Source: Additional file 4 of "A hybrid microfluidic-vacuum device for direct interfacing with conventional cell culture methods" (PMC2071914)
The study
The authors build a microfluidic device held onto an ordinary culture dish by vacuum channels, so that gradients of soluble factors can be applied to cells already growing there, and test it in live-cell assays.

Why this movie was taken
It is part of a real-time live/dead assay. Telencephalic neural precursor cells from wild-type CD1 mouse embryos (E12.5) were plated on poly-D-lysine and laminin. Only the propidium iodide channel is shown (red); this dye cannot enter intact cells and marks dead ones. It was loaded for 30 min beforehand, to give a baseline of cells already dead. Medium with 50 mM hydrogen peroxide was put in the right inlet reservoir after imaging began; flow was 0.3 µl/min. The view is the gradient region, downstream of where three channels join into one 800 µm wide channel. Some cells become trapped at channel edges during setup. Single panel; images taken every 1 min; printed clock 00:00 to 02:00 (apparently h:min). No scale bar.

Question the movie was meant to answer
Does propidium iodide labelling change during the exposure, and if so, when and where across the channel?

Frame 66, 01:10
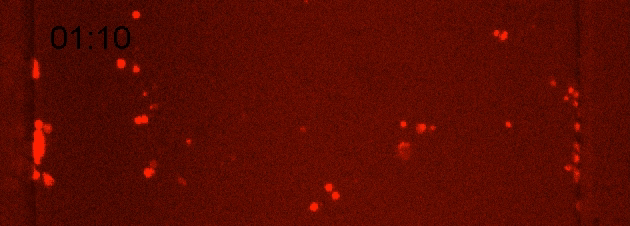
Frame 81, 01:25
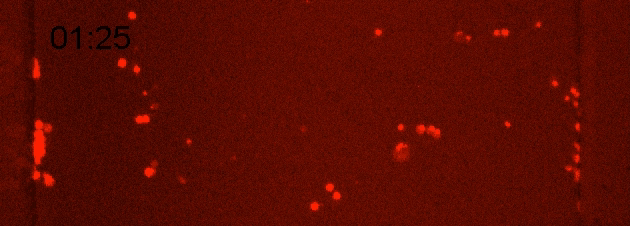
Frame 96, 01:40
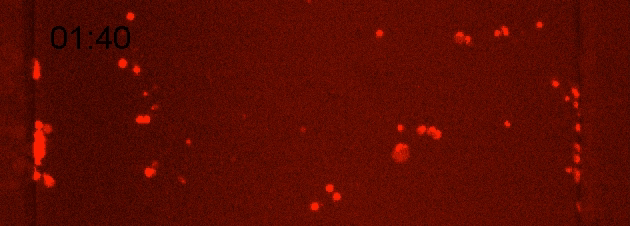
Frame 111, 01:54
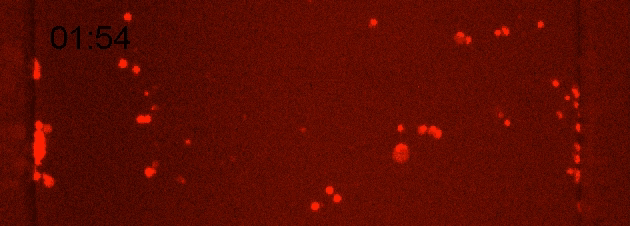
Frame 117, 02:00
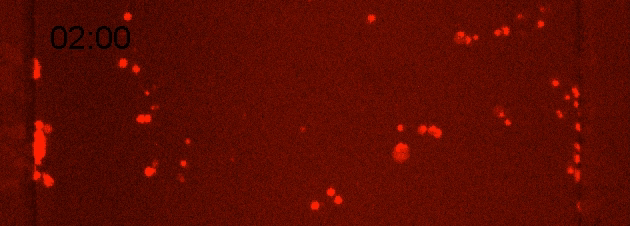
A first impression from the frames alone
Late slides run in opposite directions along the channel, which flow alone cannot explain. The notes say the top mid-channel dead cell and its clump were carried by the flow after 01:46. Over the same period the upper two corpses of the bottom mid-channel trio creep the opposite way along the channel, toward the third. Their along-channel gap shrinks slowly from 00:00, then faster after about 01:40. Two groups in mid-channel moving oppositely along the flow axis cannot both be washed downstream. Contraction or retraction of living chains, recoil after a neighbour lets go, or uneven loss of laminin adhesion would fit better for at least one of them.

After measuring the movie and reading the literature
One cell clump jumps against the flow
Late in a peroxide exposure one small clump of dying cells shifts against the flow while two dead cells elsewhere creep with it; shrinking clumps and a thread that lets go suggest cell tension, but what pulled the clump upstream was not seen.

The opposite movements are real, but rare: of 26 labelled cells tracked over frames 96-117, one moves clearly up the image, two clearly down, one slightly up, and 22 stay within a pixel along the channel. The top cell goes about 25 µm, mostly at frames 104-107; the upper pair of the bottom trio goes 5-6 µm down, while the third stays. The phase film shows the same clump jumping against fixed dirt.

The missing evidence comes first. We could not stop the flow, measure force or block contraction. We looked for a strand breaking beneath the top clump and for shortening during its jump, and found neither: it moved as a whole. No upstream thread was seen.

The first reader had the flow backwards. One loose cell rolls down the image at frames 53-60, and another moves down at 104-106, during the jump; the drawing places inlets at the top. The top clump therefore went upstream and the bottom pair downstream. Steady flow cannot have carried the clump.

Cell tension is the best single account, at about 50% for the clump and 70% for the pair. Earlier, the clump shortened from 45 to 31 px, its upper edge fixed and its lower edge drawn upstream. The pair is tied by one thread to the large chain. The far end of the thread forms a dark bulb around frames 104-111, leaves the chain, and at frame 117 moves down with the pair while the chain stays. The pair leads the tip just before, as if pulled from its own clump. It also shifts right, so it approaches the third corpse only along the channel.

Several results count against certainty. Loose cells at successively higher positions in frames 112-115 may be one cell carried upward, and two settled or loose cells creep up late, so a flow disturbance could explain the second step of the clump. The one loose cell that excludes reversal during the jump is on the far left. A pull from cells above the frame is also possible. Dense tracking shows no axial convergence of the whole gradient field, although the peroxide channel of the control region does contract. No jump against flow repeats in 2 control films.

The paper reports death counts only. Rounding with slipping retraction fibres, and peroxide-induced contraction, are known. What remains is one clump and one pair in one field: a modest case of a known kind.

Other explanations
(a) Steady flow washing both: excluded for the top clump, assuming the flow direction read from two loose cells. For the pair the direction agrees with flow, so drag may contribute (about 20% as main cause); it drifts from frame 1 while threaded.
(b) Brief or local flow disturbance: about 25% for the top clump. Against at 104-106: the loose cell then moves down, but it is one cell on the far left of the channel, so local recirculation at the top clump is not excluded. For: at frames 112-115 loose cells appear at y 223, 81, 36, 4, possibly one cell travelling up; a settled loose cell creeps up 210->205 over frames 82-117 (drift about -0.4); a loose cell in the control region creeps up 233->226 at 110-117. These could explain the second step of the top clump (113-117), though the pair moves down then.
(c) Pull or crawling by living cells out of view above: about 15-20% for the top clump, which lies 5-12 px from the frame edge; not testable.
(d) Drift, focus, saturation or tracking artefact: <2%, as stable cells and the separate phase film agree.
(e) Uneven laminin loss: may be how an attachment yields; cannot be separated here.

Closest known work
Nearest opened: PMC10165398 (passages). HeLa cells losing adhesion round up by actomyosin contraction, leave retraction fibres, and the fibre tips slip. Same: rounding, thread, slipping tip. Differs: enzyme, single HeLa cells, no flow. 
PMC5348499 (passages): peroxide causes cell contraction and neurite retraction through myosin IIA in PC12 cells and neurons. Differs: 100 µM for 12 h, no flow, no clump tracking.
PMC5931692 (search abstract only, a check, not opened): elastic recoil among neural progenitors in tissue.
Left as new: only one clump of dying precursors shifting upstream, and one threaded pair moving the other way, in one field.

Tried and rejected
Recoil by shortening of the top clump during the jump: rejected, length does not fall. Visible strand break at the jump: looked for, not seen; a faint strand at frames 51-54 is not clearly traceable later. Mid-thread snapping at the pair: rejected, the thread stays whole. Dense optical flow: S1 peroxide channel converges (top +10 px, lower end about -0.6), mostly one-sided; the gradient field shows no overall axial convergence (slope +0.006; 20% up, 19% down), which does not support field-wide axial contraction; method is unreliable among crawling cells. Debris search in PI films gave no direction; broad moving-object search was swamped by living-cell motion.

